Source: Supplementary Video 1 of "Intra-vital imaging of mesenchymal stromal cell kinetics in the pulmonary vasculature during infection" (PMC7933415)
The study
The authors follow mesenchymal stromal cells (MSCs) in a microfluidic flow system and, by intravital microscopy, in the lungs of healthy mice and mice with E. coli pneumonia, to examine how the cells behave in lung vessels.

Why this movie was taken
It is part of the in vitro flow experiments. Human pulmonary microvascular endothelial cells were grown as a monolayer in a collagen-coated BioFlux channel and activated with TNF-α (20 ng/mL, 4 h). Fluorescently labelled human bone marrow MSCs were then passed through at a shear stress of 2 dyn/cm², the standard setting. It is a single greyscale field: the first frame is a transmitted-light-type view of the channel, the last a dark-background view in which bright signal should be labelled MSCs. The text describes about 4 min of flow; no clock or scale bar is visible in the supplied frames, and frame interval and scale are not given. The caption does not state whether these MSCs were untreated or pre-activated, nor confirm the endothelial treatment or flow rate in this clip.

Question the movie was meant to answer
How do MSCs behave with respect to the endothelial monolayer under flow?

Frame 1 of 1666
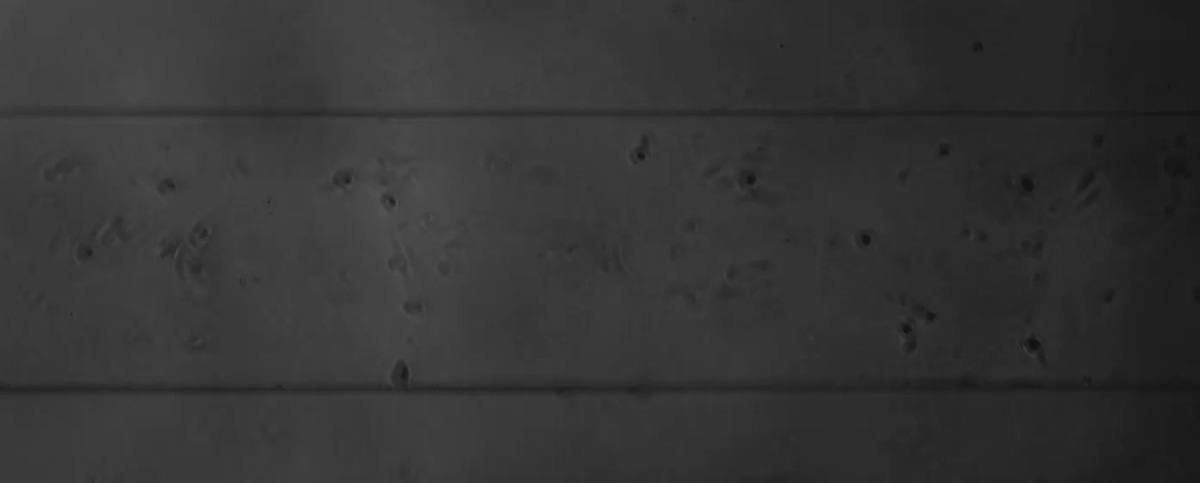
The system is a model of an inflamed lung microvessel: human pulmonary microvascular endothelial cells line a collagen-coated channel, and human marrow MSCs are to be carried over them in flowing medium. In other work, TNF-α acts through NF-κB over a few hours to make endothelium display E-selectin, VCAM-1 and ICAM-1. Leukocytes use these in sequence, with selectins slowing the cell and integrins then holding it. MSCs generally lack the main selectin ligand PSGL-1 but carry β1 integrins, including variable VLA-4, and CD44, so whether they can be captured at 2 dyn/cm², a shear in the low venular range, is the open question. The experiment pits bond formation against drag: a cell may pass by, roll, or arrest.

For now, the frame shows only the vessel-like bed between its two walls. Spread endothelial cells are thin and give little transmitted-light contrast, so the faint elongated outlines are probably parts of the monolayer, but its confluence cannot be judged. The scattered compact, dark bodies, some in small clusters, could be rounded or loosening endothelial cells, or MSCs already present; without fluorescence they cannot be assigned. A single frame also cannot show flow, or separate attached cells from moving ones.

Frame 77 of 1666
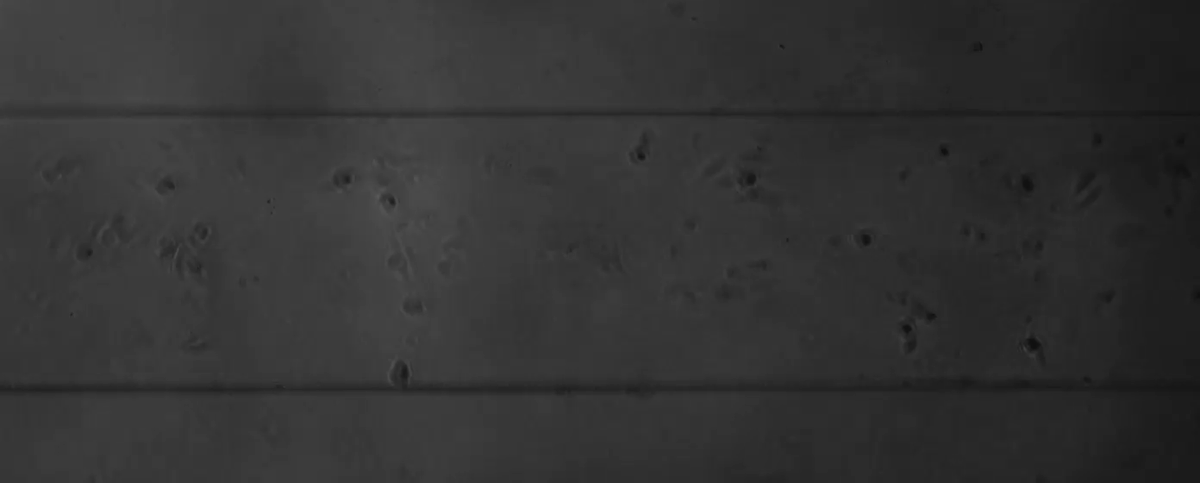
The resident cells in the channel have probably not moved, but almost no independent time has been sampled. Nearly all of this interval is one exposure held on show, so its stillness says nothing about adhesion. A second, slightly dimmer exposure arrives only at the end, and in it the compact bodies, the small clusters and the paired elongated cells near the upper wall keep the same positions and outlines. Over that single step none rolls, spreads or comes loose. They could be anchored, through integrins on the collagen or contacts with neighbouring cells, or be sitting in fluid that is not yet moving, because nothing drifting past reveals the flow.

No MSC is seen arriving or being captured. With only two exposures, a fast, unbound cell would easily be missed in this low-contrast view. The pair serves best as a map of the bed: bodies present now should not later be counted as arrests from flow, and any later capture can be compared with where they lie. Whether they are settled endothelial cells, loosening ones or early MSCs remains open.

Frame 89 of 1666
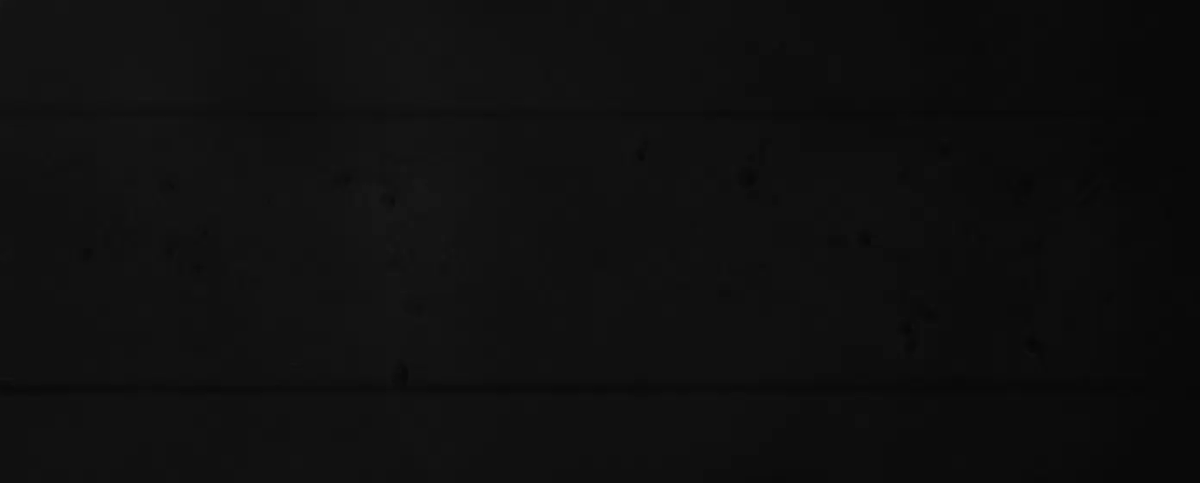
The cells in the channel have not visibly changed. The bodies that can still be made out, including the cell against the lower wall and the small cluster nearer the downstream or upstream end (flow direction is still unknown), sit where they were. The fading of the thinner cells, such as the elongated pair, reflects the transmitted light being turned down, probably for fluorescence, so it should not be read as endothelial detachment or death.

No labelled MSC is visible yet. The resident bodies still appear as dark shadows, with no emission of their own. If fluorescence excitation is already on, that favours unlabelled endothelial cells or debris over MSCs already in place. If it is not, their identity stays open. From here the endothelium will be largely invisible, so capture will have to be inferred from how a labelled MSC slows, rolls or stops, without seeing the endothelial cell it touches.

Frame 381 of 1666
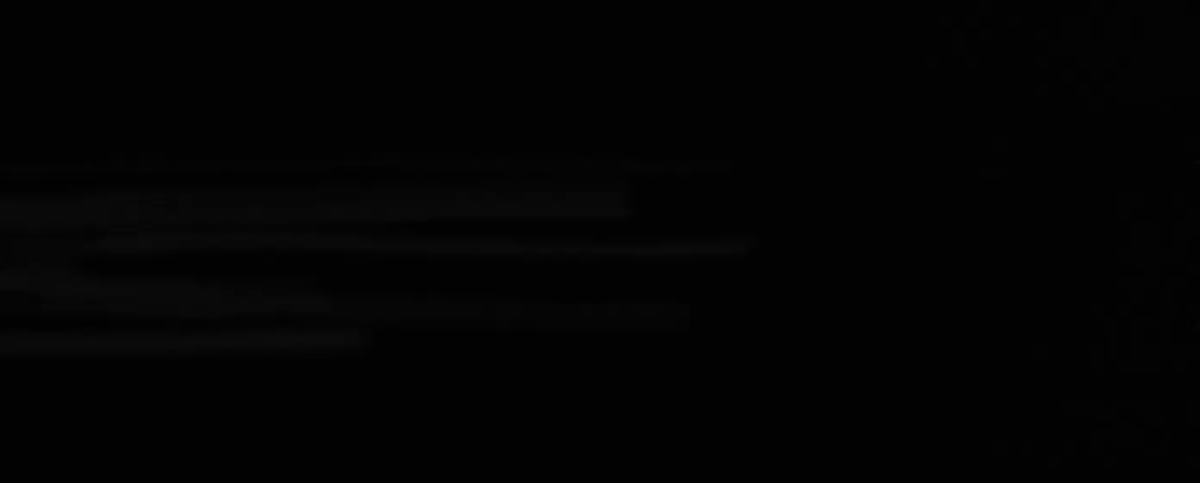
Labelled MSCs are now probably being swept through the channel in suspension, with drag far outweighing any grip on the endothelium. Each faint streak along the channel axis is best read as one or more fluorescent cells smeared by their travel during a single exposure, some over more than two channel widths. After a long dark stretch without any label, the first signal is a pair of short paths at one end of the field, and the next exposure shows longer paths reaching about three-fifths of the way across from that same end. This fits a first wave of cells entering there. They run clear of the side walls, where flow is slowest. Their different lengths may reflect different heights above the endothelium, or cells entering partway through the exposure.

No MSC has visibly arrested. A held cell would concentrate its light into a compact bright spot, and none appears. The resident bodies give no visible emission now that fluorescence is evident, so they are more likely unlabelled endothelial cells or debris than earlier MSCs. Brief tethering cannot be excluded.

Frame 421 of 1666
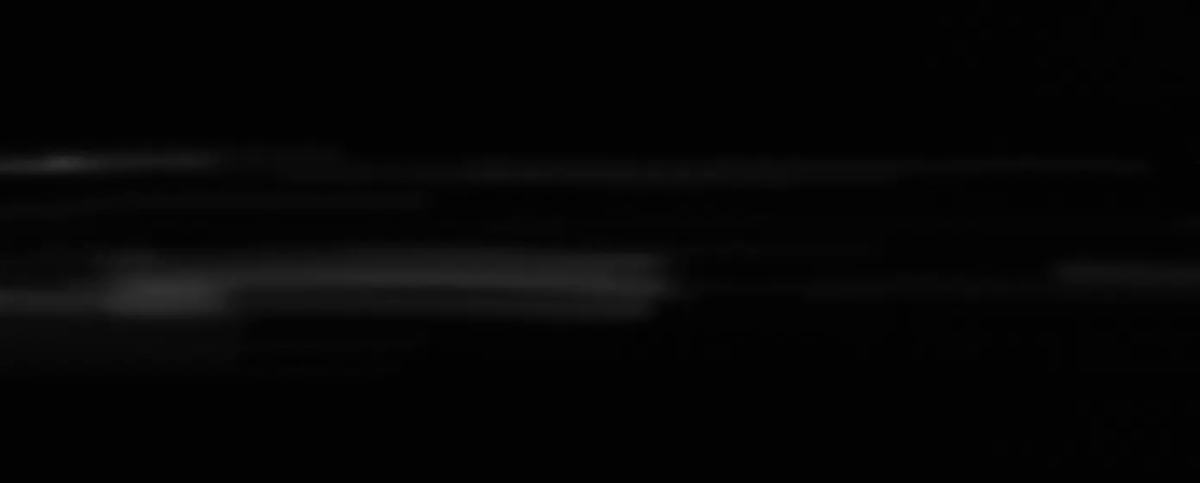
Labelled MSCs are being carried freely downstream, with drag still overwhelming any adhesion. Individual cells can now be followed: where one streak ends, a matching streak begins in the next exposure on the same line, so each is one cell's (or clump's) path. This settles the flow direction, from the end where signal first appeared toward the opposite end. Followed cells cover roughly half the field per exposure without obvious slowing, unlike selectin-type rolling. The shorter streaks at frame 381 are therefore largely cells caught partway through entry, not necessarily slower ones nearer the endothelium.

More signal is entering, including a broad, bright track that is probably a clump or several cells abreast, or a cell out of focus. Its brightest patch lies where two paths overlap, so it is not evidence of arrest. A small bright spot on the upper track could be overlap or a momentary slowing; only its persistence would show capture. No firm adhesion is visible yet.

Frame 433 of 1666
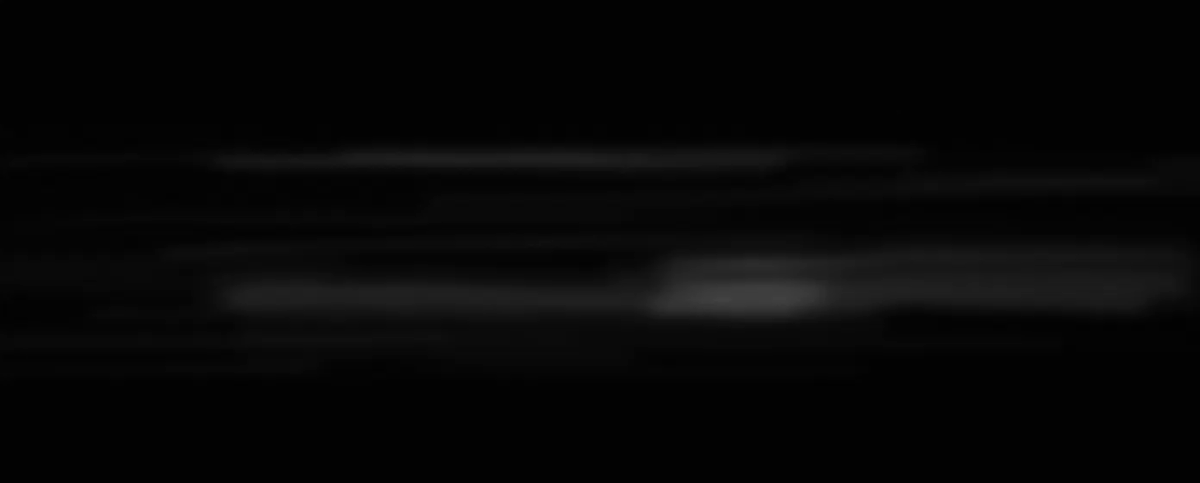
Labelled MSCs are still passing over the endothelium without being held, and the two possible arrests from the last interval are now ruled out. The upper-track cells have resumed exactly where their earlier paths ended and crossed about half the field, leaving no bright spot behind. That spot was overlap or, at most, a very brief slowing. The broad group has likewise moved on to the downstream end, covering nearly the same distance as before. The new brightest patch is again overlap, where a following cell's path runs onto the start of the broad group's.

The followed cells travel similar distances despite their different lines, with no clear sign of one being slowed by bonds. In shallow laminar channels, cells skimming the floor lag behind those higher up, so these are probably mostly above the endothelium, with little chance for their integrins or CD44 to engage it. Their freedom therefore does not yet show that contact fails to capture MSCs. Faint streaks upstream show that more cells are arriving.

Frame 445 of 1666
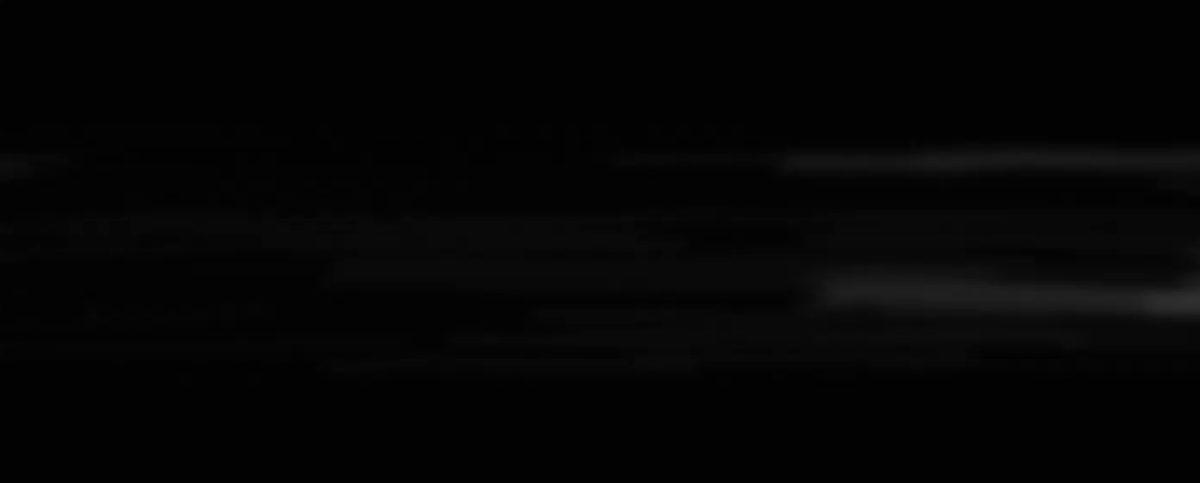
Flow is clearing the bright MSCs from this stretch of endothelium, with none retained. The cell that was following the broad group has picked up where its path ended and reached the downstream edge, as has the upper-track cell. The former bright patch is now dark, which supports overlap rather than capture, since an integrin-held cell would have kept shining there. The new bright patch at the downstream edge lies where the broad group should be leaving as its follower arrives, so it too is probably overlap.

The stream behind them carries mostly dim paths, probably cells that are weakly labelled or out of focus, with one brighter cell just entering on the upper track. One faint path near the lower margin appears to continue an earlier one but covers only about a third of the field. If it is the same cell, it is moving more slowly, perhaps in slower fluid near a wall or the floor. Brief tethering is possible, but neither a stop nor rolling is visible.

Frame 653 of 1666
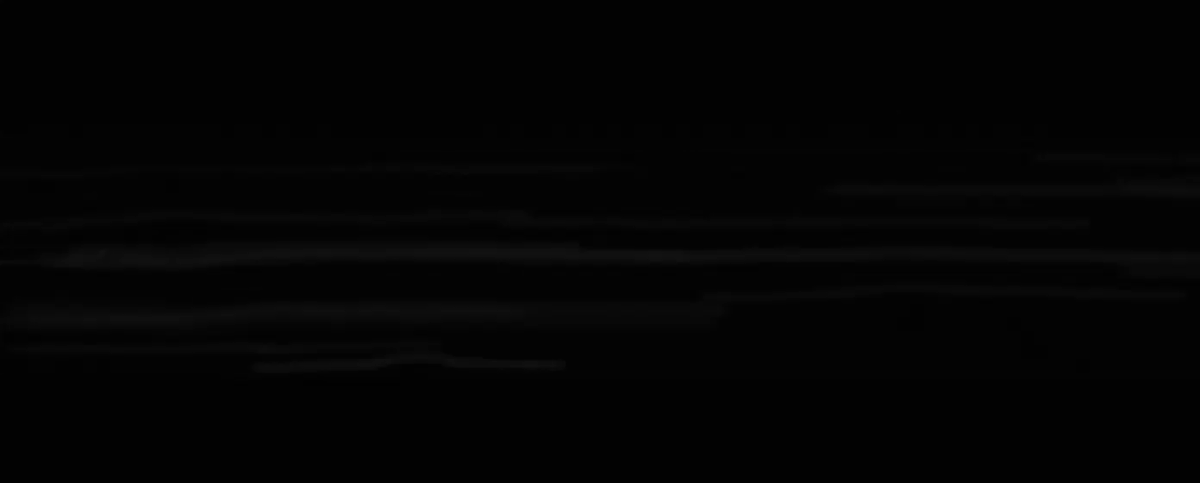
The suspension keeps delivering MSCs to the endothelium, but none has been captured firmly. After the first bright group left, more bright cells followed it through the lower half, then the paths became dimmer, and by now several cross the bed again. No cell-sized compact signal stays at one place across exposures, as an integrin-held cell would. A speck cut by the downstream edge does persist for three exposures, but it is only half a cell tall and has a dark rim, so it is probably not an MSC.

The slow path noted near the lower margin now looks less like an isolated tether. Complete paths there span about a quarter of the field, while mid-channel cells still cover roughly half. This modifies the earlier impression of similar speeds and fits laminar flow, in which fluid near a wall or floor moves more slowly, though weak bonds could add to it.

Paths across the whole channel have become about half as wide as before. A shift shared by so many cells probably reflects refocusing toward the cells' plane rather than cells settling. If that plane is now near the monolayer, contact should be easier to see from here on. The slight bends could be deflections or vibration, and do not demonstrate rolling.

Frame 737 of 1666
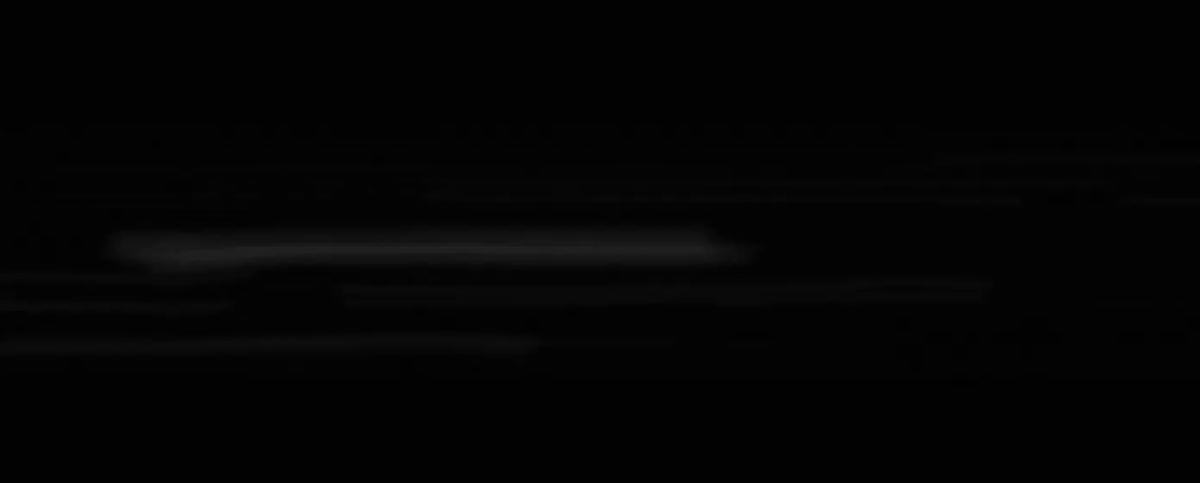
Flow is still moving the MSCs past the endothelium without firm capture, and even the slow cells near the lower margin behave like freely carried ones. The crisp, slightly bent path there continues straight along the same line in the next exposure, then runs out downstream, covering about a quarter of the field or slightly more each time. A rolling cell would be expected to speed up and slow down as bonds form and break. This steadiness favours slower near-wall or near-floor fluid over the tethering considered earlier, though very brief bonds could be averaged out.

A much brighter group has now entered mid-channel and covered about half the field in one exposure. Its two slightly offset leading ends suggest a small clump or several cells travelling together. In other work, MSCs, which are large and prone to clumping, lodge in narrow lung capillaries; this wide channel offers no such constriction, so holding them here would depend mainly on adhesion.

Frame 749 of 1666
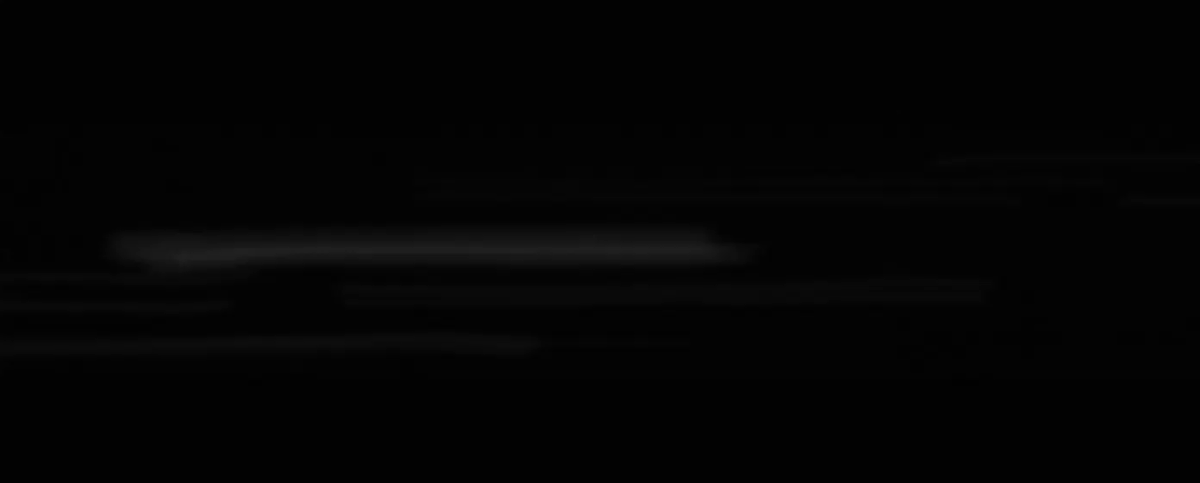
The MSCs have not been caught by the endothelium here. This is the same moment of flow shown again, not a pause in their movement. The bright mid-channel group, the slower path near the lower margin and the faint paths around them all keep the same lengths, ends and bends. Cells that had stopped would instead collapse into compact spots, and cells still travelling would have extended their paths downstream. The movie is therefore most likely holding a single exposure across these frames.

The interval thus adds no evidence about adhesion, rolling or speed. It also sets a condition for calling capture later: a compact MSC signal must stay in place across separate exposures, while other cells visibly move past it. Whether the bright group, possibly a clump, slows through integrin or CD44 contacts can only be judged once the next exposure shows where its path resumes.

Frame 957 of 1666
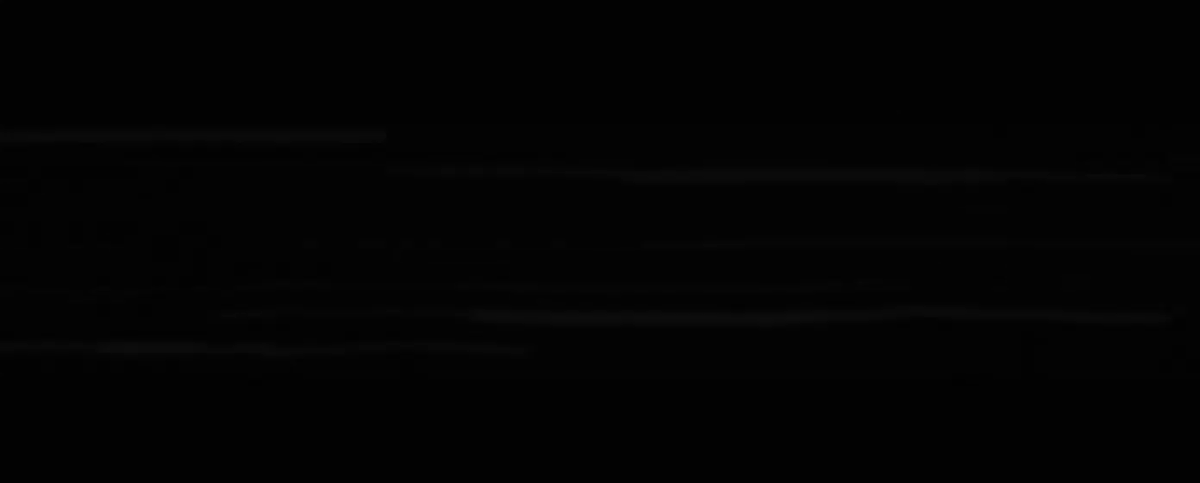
One MSC is caught on the bed, creeps slowly downstream and is then torn free, the first clear adhesive-like interaction with the surface. A compact, very bright signal, about one cell tall, appears in the upper half of the channel around frame 883 and remains for three successive exposures while other cells streak past. It advances only about two cell diameters per exposure, roughly 2% of the field, and unevenly. By frame 922 a path starts exactly where the spot last was and covers 40% of the field, so the cell has gone back to free travel about twenty times faster. The spot's total light stays constant and matches that of the departing path, which supports one cell throughout rather than overlapping paths.

Slow, uneven creep with sudden release is what short-lived bonds under drag would give, perhaps VLA-4 with VCAM-1. In other work at a much lower shear, MSCs moved about 25 µm over TNF-α-activated endothelium before arresting (PMC11762871). Here the bonds did not mature into arrest. The capture began less than a cell's width downstream of a compact body seen on the bed at the start, so a mechanical snag on a raised cell may have helped, and the frames cannot separate this from molecular binding.

All other MSCs passed freely. The bright mid-channel group left no retained signal.

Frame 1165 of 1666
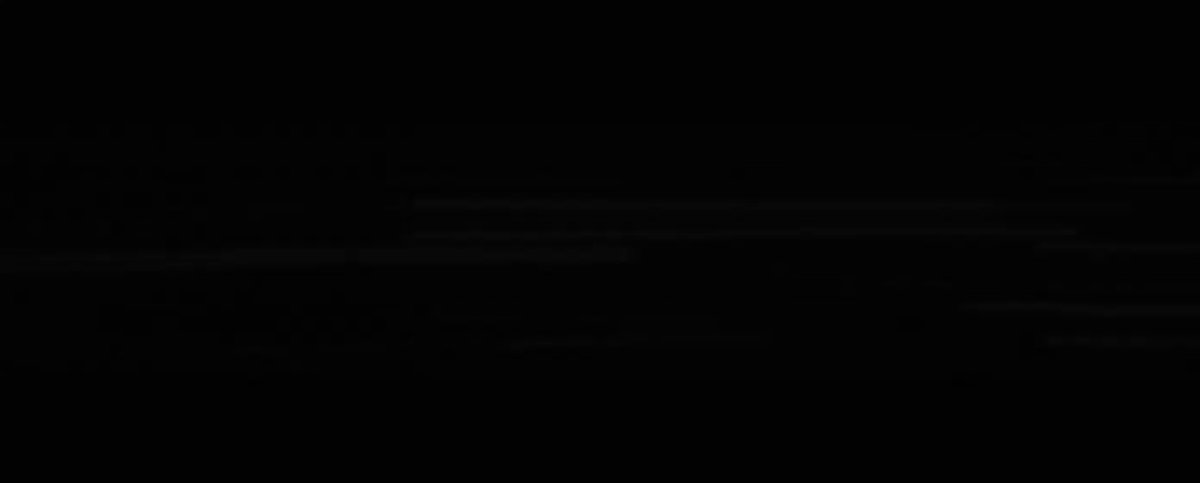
Flow delivers another wave of MSCs over the endothelium, and none is visibly retained. Cell traffic thins, peaks about two-thirds of the way through the interval with many paths crossing at once, then eases, leaving mainly mid-channel paths and no compact signal that stays put.

Speed now maps onto position on both sides of the channel. Complete paths near the upper margin cover about 25 to 31% of the field, those near the lower margin up to a third, and mid-channel cells about 40 to 60%. This strengthens laminar drag, rather than weak bonds, as the main cause of the slow travel.

Several cells bend at about the same place downstream in the lower half, at different times. That favours deflection by a fixed feature over the vibration considered earlier. The bend lies just before a small cluster of resident bodies mapped at the start, so raised cells on the bed are a plausible cause, though a fixed optical distortion could mimic it.

Near the downstream edge, a brighter lower path appears at nearly the same spot in two exposures. In each case it begins where the preceding exposure's path ended, so these are two different cells leaving along one line, not a pause or a capture.

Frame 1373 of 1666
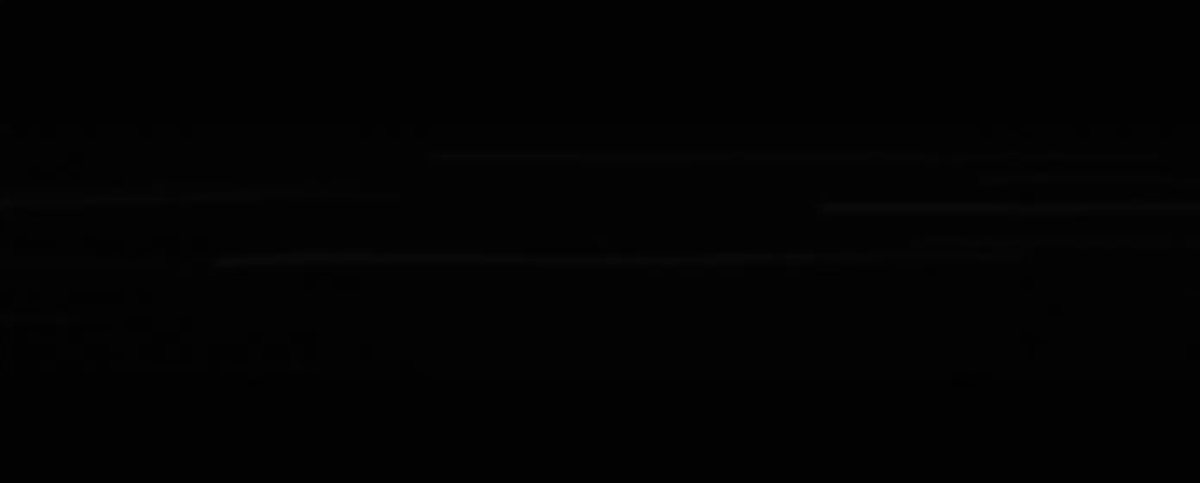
Flow is still carrying the MSCs past the endothelium without firm capture. Traffic begins sparse, builds through the first third of the interval, stays heavy in the middle with many paths crossing at once, then thins to a few narrow ones at the end. This probably reflects uneven delivery of suspended cells, and no compact signal is left behind as it thins.

Short bright sections appear on an upper path and later mid-channel. Each is gone in the next exposure, and most seem to lie where paths meet, so overlap or a very brief pause explains them better than integrin-held arrest.

Downstream, paths on several lower lines again bend at about the same distance along the channel, strengthening deflection by a fixed feature.

The last cells are travelling further in each exposure. An upper and a mid-channel path now span over 60% of the field, and each starts where a path ended in the exposure before, so at least these two are probably single journeys rather than several cells joined end to end. Either the fluid has sped up, the exposure has lengthened, or these cells ride higher, where laminar flow is faster. None of these would favour bond formation.

